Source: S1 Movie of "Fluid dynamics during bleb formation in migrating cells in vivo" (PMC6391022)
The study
The authors film primordial germ cells (PGCs) inside living zebrafish embryos. These cells migrate using blebs, which are rounded protrusions of the plasma membrane. The authors measure cell volume and cytoplasmic flow to ask where the material that fills a bleb comes from.

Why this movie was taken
It goes with the volume measurements. It shows one PGC, from an embryo about 12 hours post fertilization, with mCherry on the plasma membrane and GFP in the cytoplasm. Spinning-disk confocal stacks (13 slices, 2 µm apart; 63x water objective; 25°C) were taken every 5 s, and both signals were combined to build a 3D surface. The frames show this computed surface as a dark mesh on grey, not the raw fluorescence, in a single panel. No perturbation is stated for this cell; whether it received the control morpholino used for the related group of cells is unclear. The printed clock runs from 00:00 to 01:00 (min:s) over 13 frames. Scale bar 5 µm.

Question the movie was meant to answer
How does the shape of the cell surface change over one minute, and does the total cell volume change when blebs form?

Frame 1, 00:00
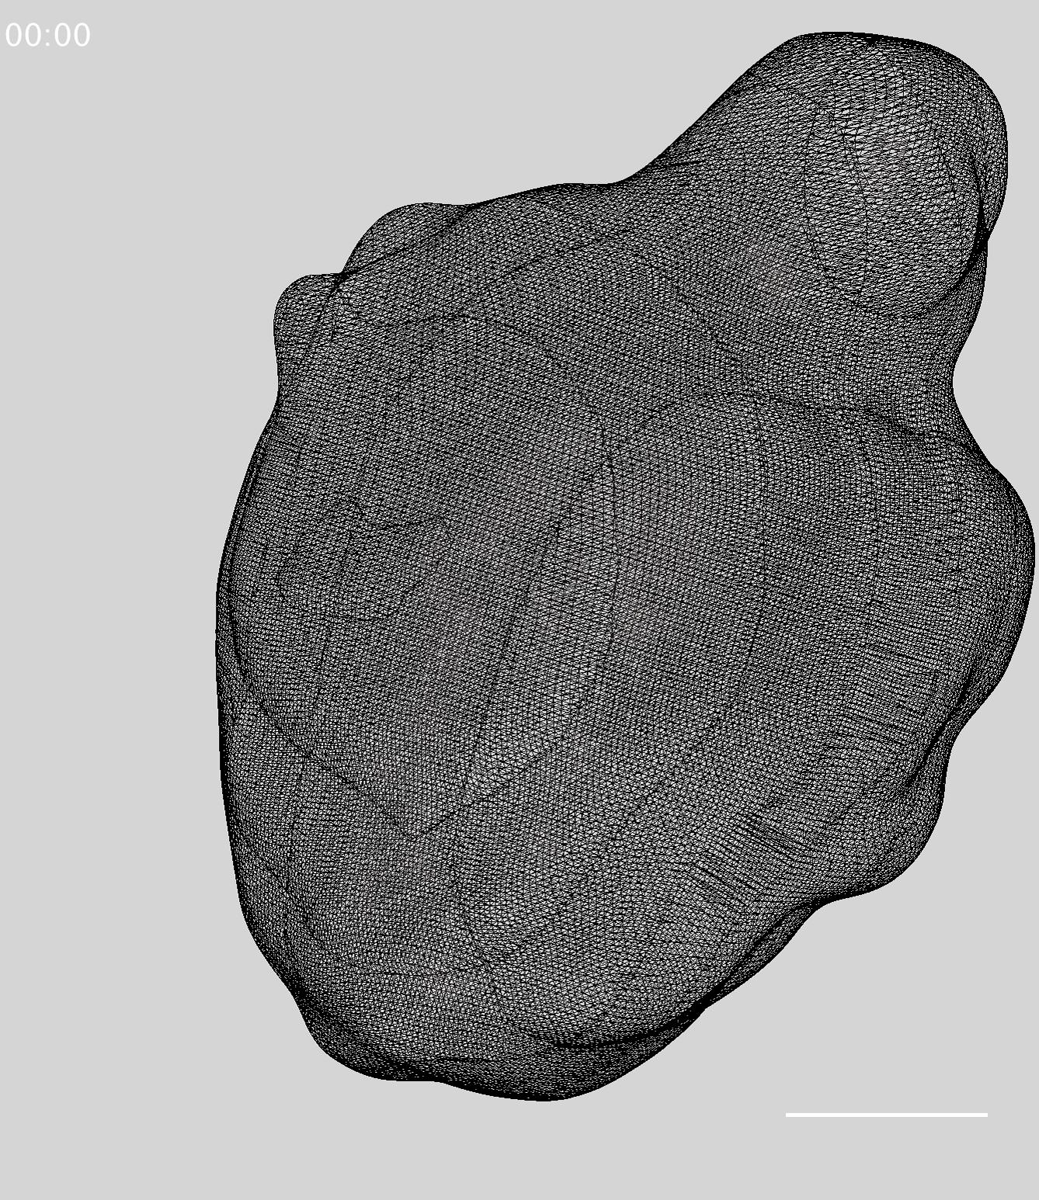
This primordial germ cell is a migrating precursor of sperm or eggs, and it already carries several bulges at different sites on its surface. In zebrafish, these cells move by blebbing. Myosin II contracts the cortical actin under the plasma membrane and pressurises the cytoplasm. Where the membrane detaches from the cortex, or the cortex gives way, cytoplasm pushes the membrane out within seconds. Actin then reassembles beneath it, and the bleb either retracts or is consolidated into the advancing front, normally biased by the chemokine Cxcl12a.

The open question is what fills the bleb. If cytoplasm is merely redistributed, the rest of the body must give up volume and the total stays constant; if water enters across the membrane, the whole cell should swell. The surface computed from membrane mCherry and cytoplasmic GFP tests this, though the frame prints no volume.

The cell is about 29 µm along its longest dimension by the printed bar, and clearly polarised in shape: a broad, rounded lobe, roughly 7 µm wide, projects from one end through a slight neck, probably a bleb or a front built from earlier ones. Lower swellings line one flank and continue into a broad raised area across the neighbouring face, and two small knobs sit on the opposite shoulder. One time point cannot show which are expanding, retracting or stable, nor which way the cell is migrating.

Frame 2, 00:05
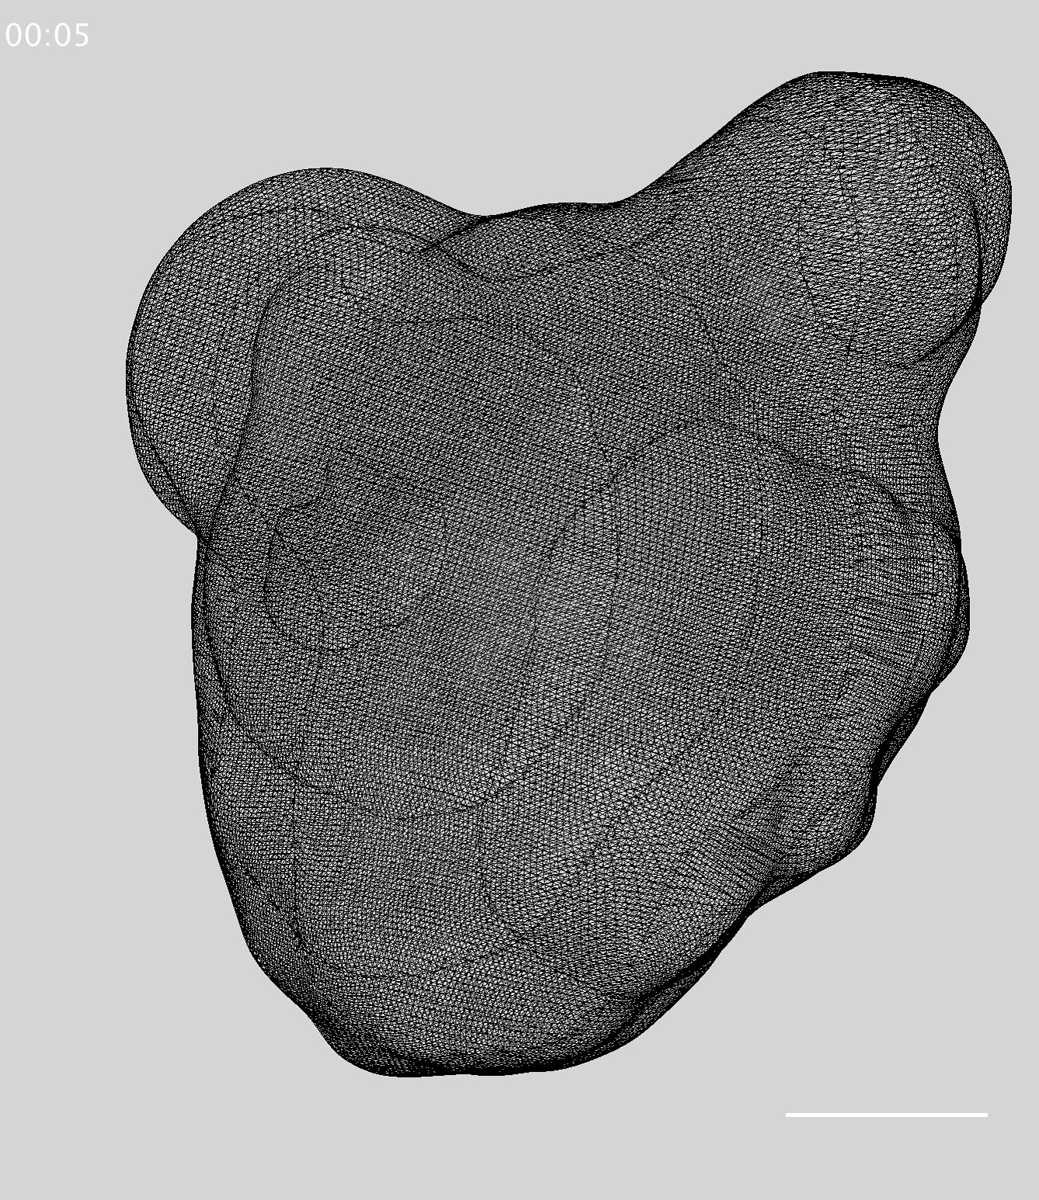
The cell has inflated a large new bleb in under 5 s, on the shoulder where the two small knobs sat. A single smooth dome about 10 µm across at its base now stands there, its edge roughly 3–4 µm beyond the old outline. The knobs have been absorbed into it, so they may have been its first stage, though no intermediate was captured. This speed and roundness fit pressure-driven inflation of membrane freed from the cortex better than actin polymerisation, but actin is not labelled here.

The opposite flank has drawn in by about 1.5 µm and its swellings have flattened, while the earlier broad lobe has lowered by about 1 µm at its tip without expanding. Part of this could be a slight shift of the whole cell, since the near flank moved outward about 0.6 µm. Still, gain on one side with loss on the other is what cytoplasmic redistribution predicts. Depth is hidden in this view, so constant volume is not proven.

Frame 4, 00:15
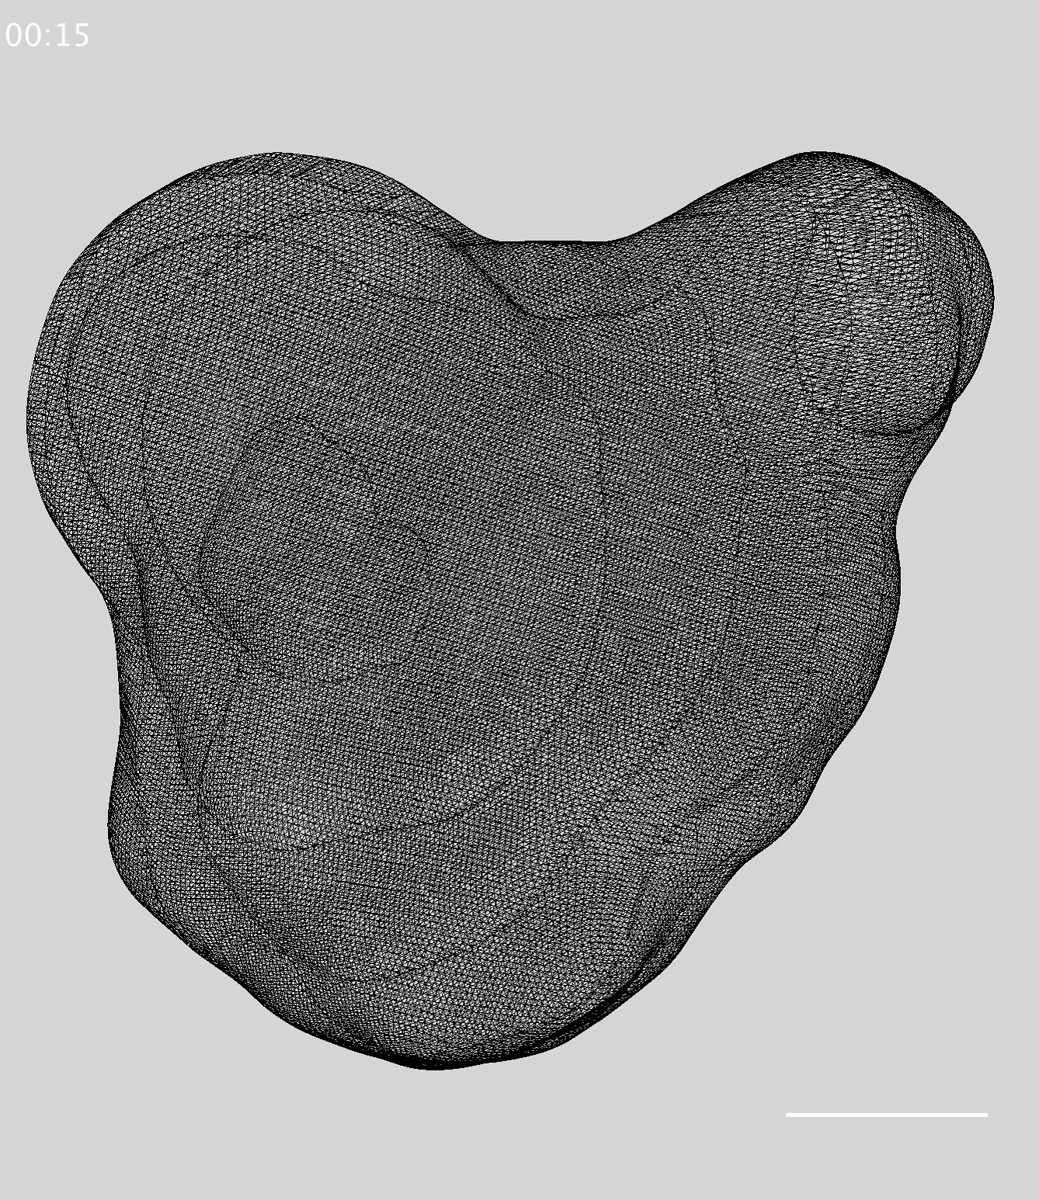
The cell keeps filling the new bleb while its older front and opposite flank give up ground, which strengthens the case for cytoplasm being redistributed. The bleb's leading edge advances about 2 µm by 00:10, then only a few tenths of a micrometre by 00:15, so inflation is nearly over. Its base widens from roughly 10 to 13 µm, and the sharp crease at its lower edge opens into a shallow concavity. More membrane may be peeling off the cortex, or the cell body may be flowing into the bleb.

As growth slows, a second, shallower bulge rises on the same flank below the bleb, moving out about 2 µm, mostly after 00:10. Pressure may be finding another weak site there.

The older lobe sinks about 2 µm at its tip, and the opposite flank draws in about 1.7 µm and smooths. The broad raised area on the face beside that flank also collapses: its rim, distinct at 00:05, shrinks to a smaller folded ridge at 00:10 and is gone by 00:15. The cell is therefore probably giving up volume along the viewing axis too, in a place the outline does not record, consistent with cortical contraction. The lower end barely moves, so simple drift cannot explain all of this. Total volume still cannot be read from the outline.

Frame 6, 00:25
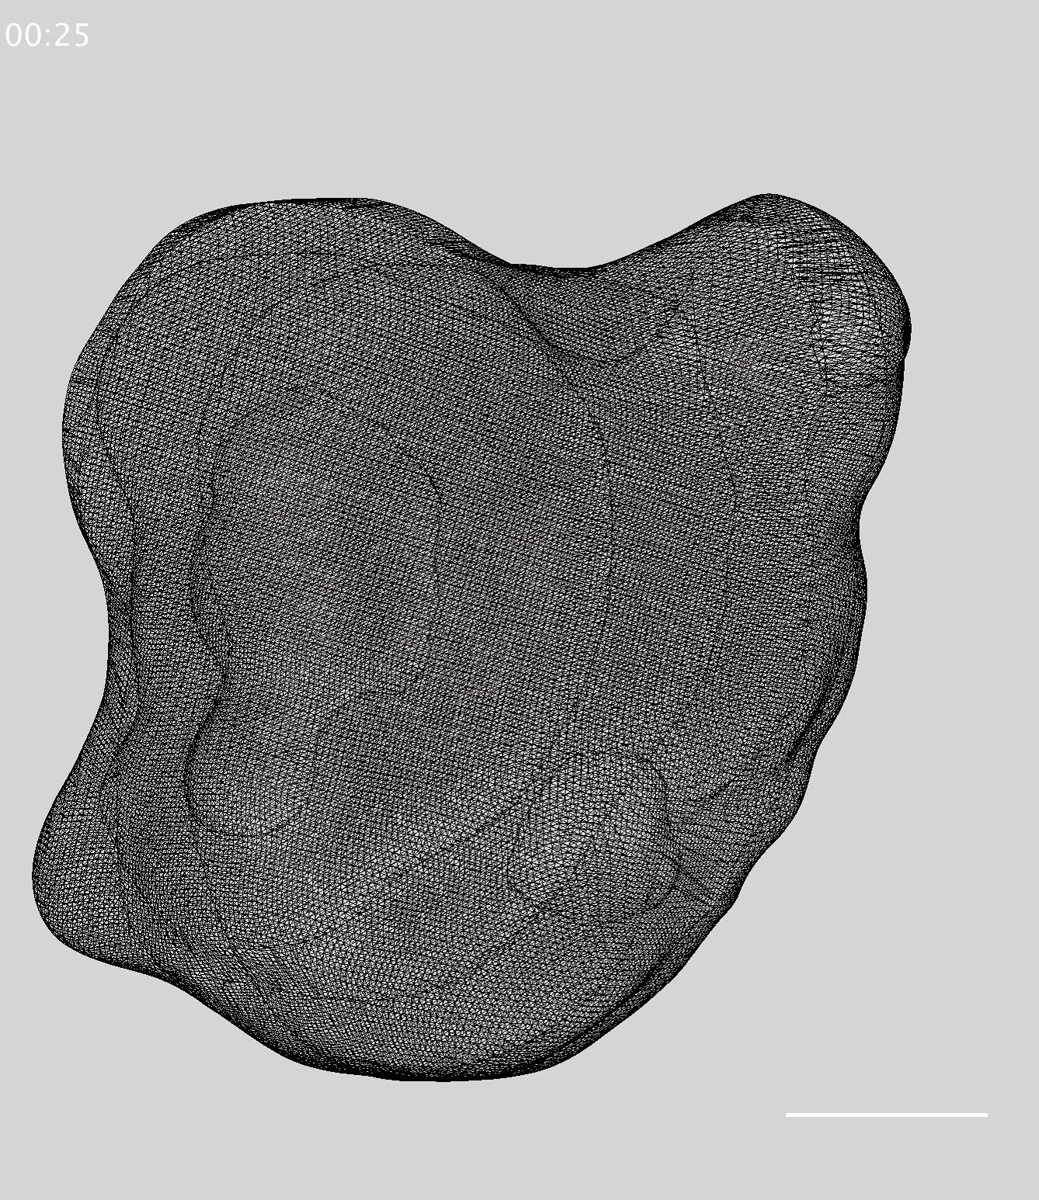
The cell has switched its outflow site: the second bulge becomes a distinct bleb while the large bleb stalls and begins to retract. The new bleb pushes out about 1.7 µm by 00:20, then only about 0.2 µm more, the same fast-then-slow growth as its predecessor. The large bleb holds at its side until 00:20 while its crown settles by about 0.5 µm, then withdraws to about 1 µm short of its earlier reach and flattens at its crown. Actomyosin has probably reassembled under its membrane and begun pulling it back, perhaps helping drive cytoplasm into the newer bleb, although the new bleb did most of its growing first.

The older lobe shortens by about 2 µm sideways, faster after 00:20, and the flank below it draws in about 0.7 µm. These losses exceed the new bleb's gain, so the visible outline shrinks by about 6%. That need not mean volume loss: cytoplasm may have moved along the viewing axis. A new rounded contour about 4 µm across appears at 00:25 near the corner diagonally opposite the large bleb, suggesting a bulge or dent on the upper or lower face. The larger contour nearer the large bleb was already present at 00:15.

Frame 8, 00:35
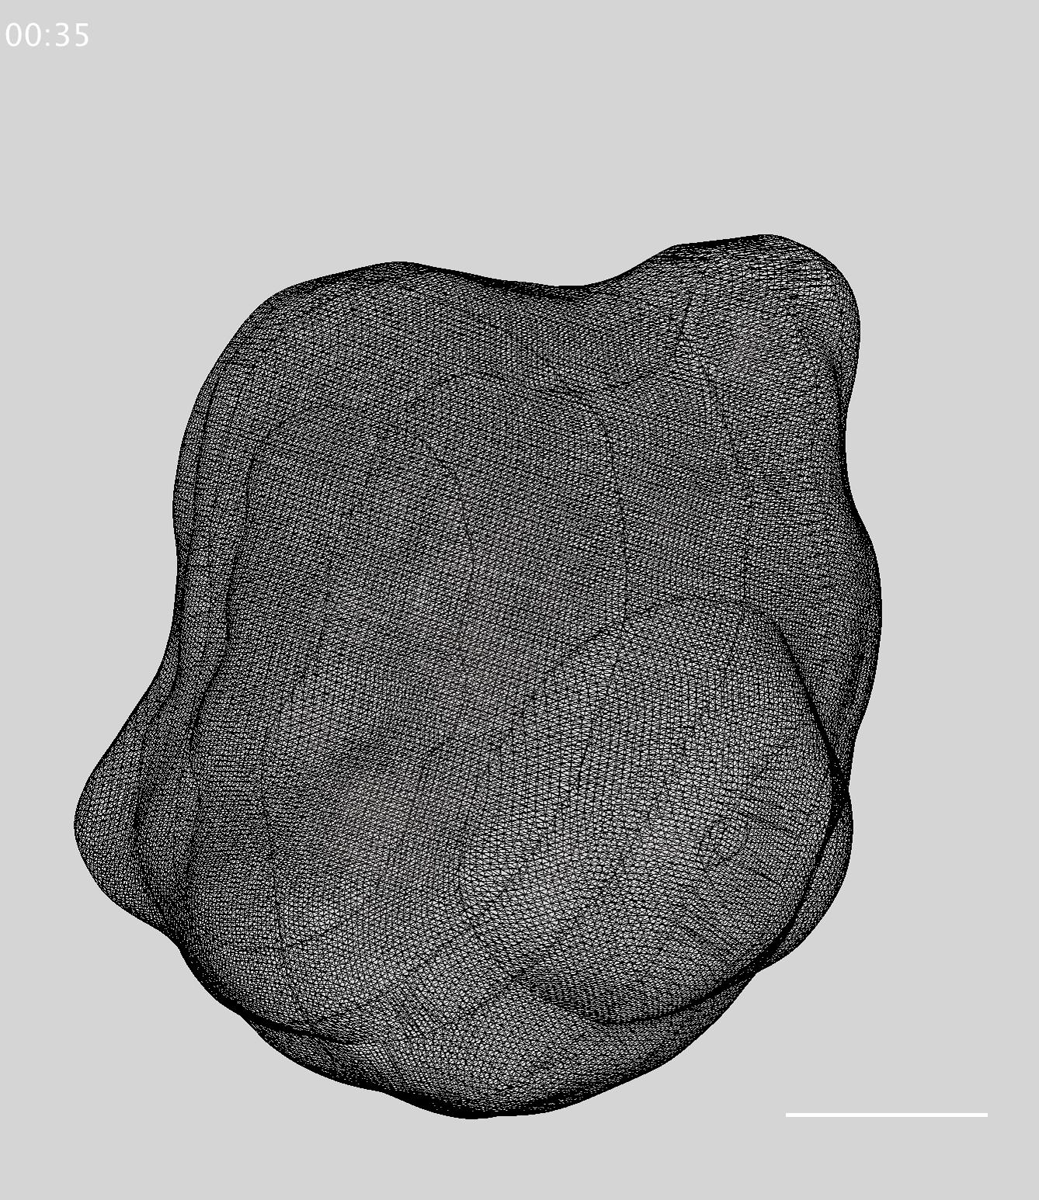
The cell redirects its outflow again, inflating a third major bleb diagonally across the body from the large first one. An opaque rendering of what appears to be the same cell (the paper's S3 movie) shows this bleb as a dome on the face turned toward the viewer. The small rounded contour seen at 00:25 was therefore its start, not a dent: it grows from about 4 µm across to 7–8 µm by 00:30 and roughly 10 µm by 00:35, when its rim overhangs the neighbouring flank. That flank, previously drawing in, bulges about 2 µm outward, mostly after 00:30.

Meanwhile the first bleb retracts steadily, by nearly 3 µm at its side, the second withdraws about 1 µm, and the older lobe shrinks too. The lower end advances about 1 µm. Simultaneous filling and emptying supports cytoplasm being redistributed, probably pushed by cortical actomyosin contraction in the retracting regions toward a newly weakened cortex. The whole outline also shifts by roughly 1 µm toward the growing corner, which inflates the apparent retractions on the other side but cannot create the new bulge. Because much of the growth lies along the viewing axis, the smaller outline does not show volume loss, though constancy remains unmeasured here.

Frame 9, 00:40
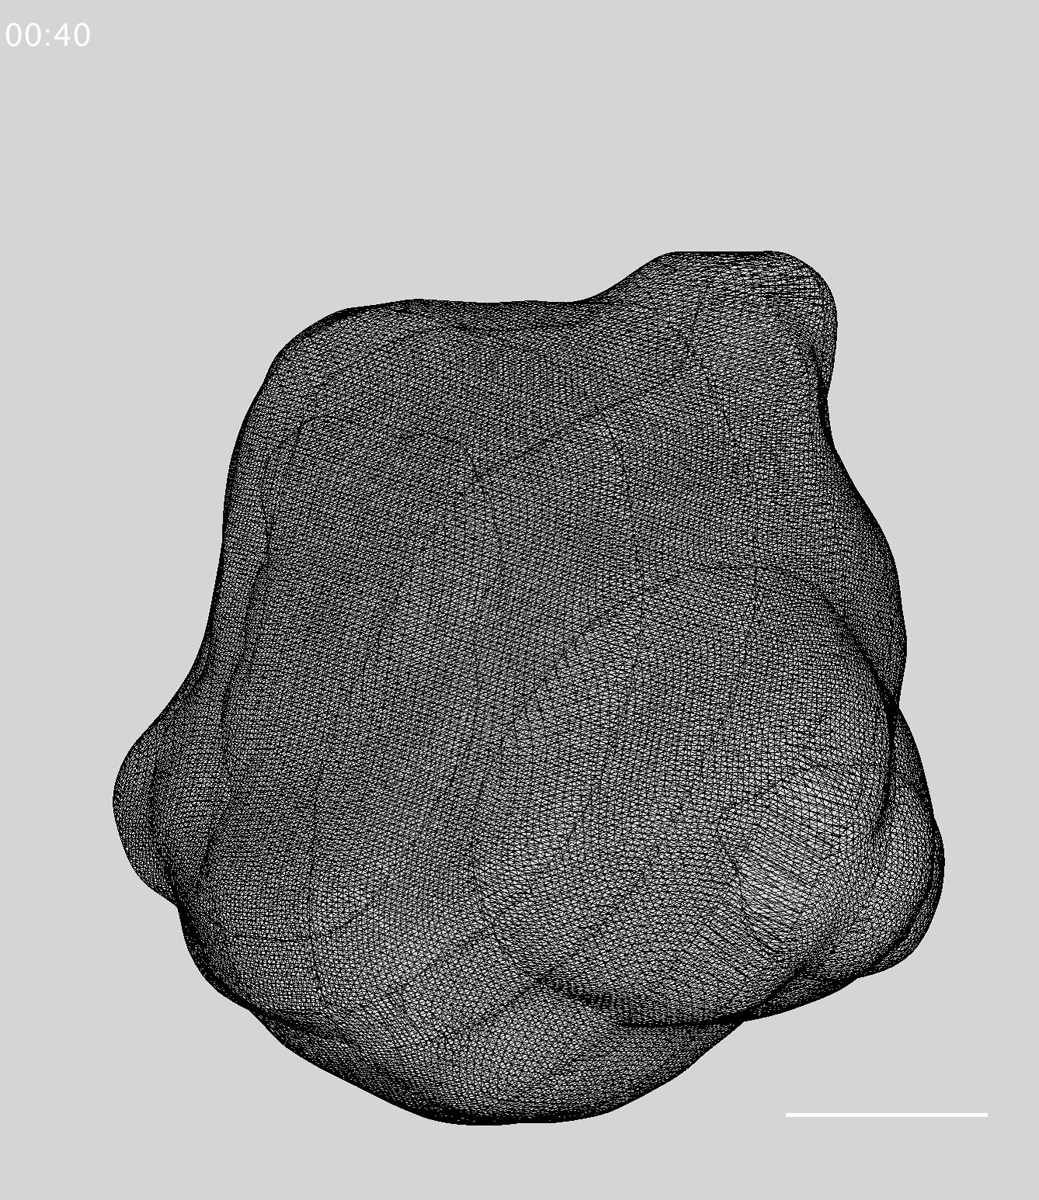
The cell concentrates its outflow on one corner, where the third bleb keeps widening and a smaller bulge swells out beside it. This bulge was only a sliver behind the bleb's rim at 00:35. It now protrudes about 2.3 µm farther, set off by a groove, while the third bleb's own rim advances about 1 µm toward the flank. Perhaps the cortex is giving way next to the first breach, or membrane is detaching in steps; without actin these cannot be separated.

Across the body, the first bleb withdraws another 1.2 µm and flattens, now blending into the cell body, and the second bleb shortens by about 1 µm. The older lobe shrinks by about 0.5 µm. The lobe's side moves opposite to the growing flank, so whole-cell drift cannot explain everything. Cytoplasm has probably been squeezed from the retracting side, where cortex is likely rebuilt, into the new corner. This again favours redistribution over swelling, but the outline gives no volume.

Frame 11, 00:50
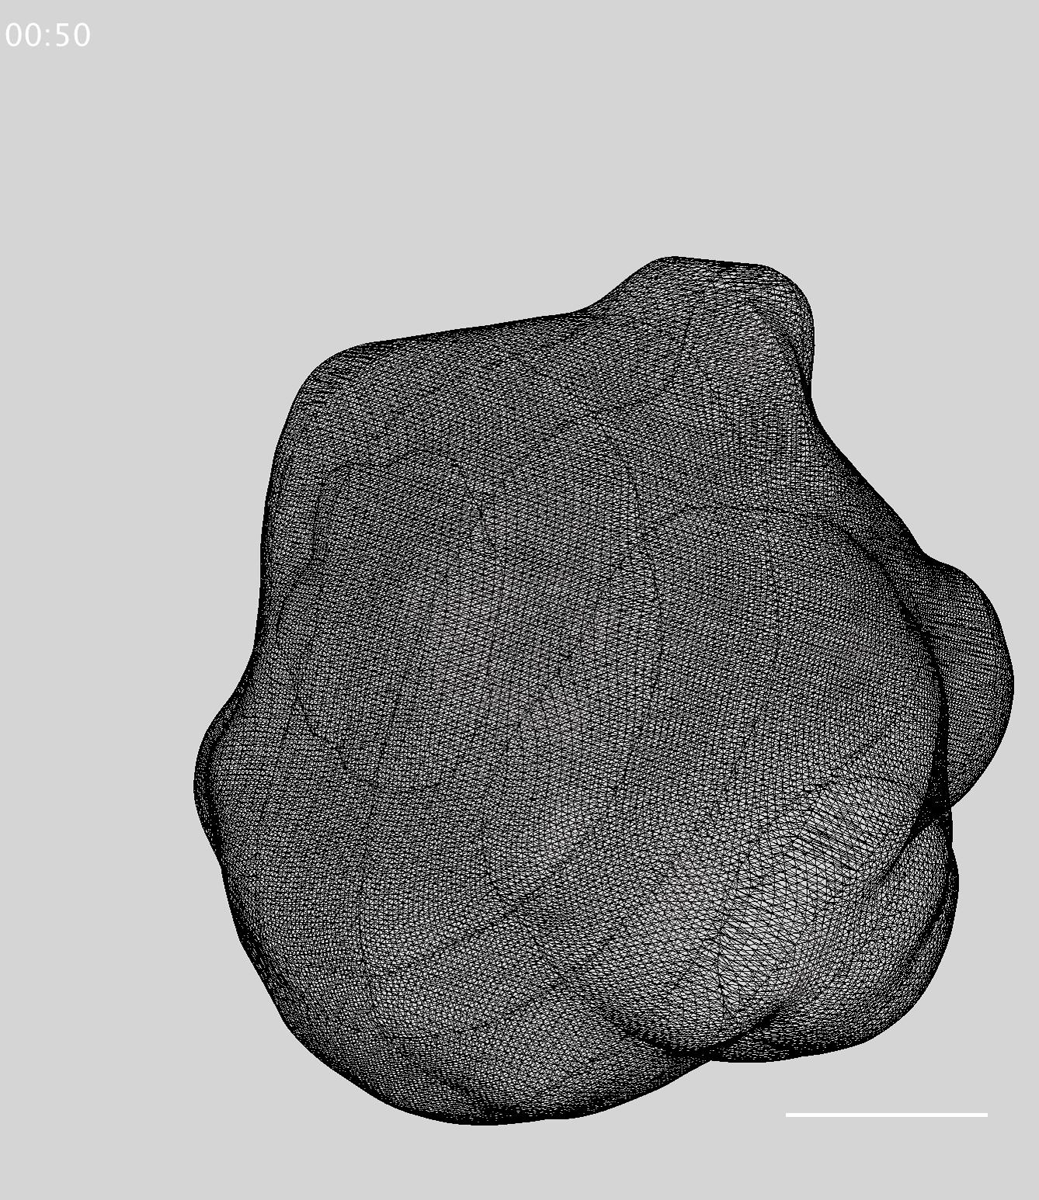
The cell opens another outflow site on the growing side. The flank just above the third bleb, so far a broad swelling, rounds up into a distinct bleb about 6 µm wide. It advances about 1.8 µm by 00:45 and 0.9 µm more by 00:50, decelerating like its predecessors. The third bleb still widens by 1–2 µm, while the corner bulge spreads about 2 µm toward the lower end, then stops, and its side slips back slightly. Pressure is probably escaping through several neighbouring patches where membrane or cortex has given way.

The second bleb withdraws steadily, about 2 µm in 10 s, and is now nearly absorbed. The first bleb's remnant and adjoining flank draw in about 1 µm, as expected if rebuilt actomyosin is contracting there. The lower end stays put and the older lobe narrows slightly, so drift alone cannot explain the pattern. The cell is shifting bulk from one side to the other, consistent with redistribution, though whether this marks a change of migration direction is uncertain and volume remains unread.

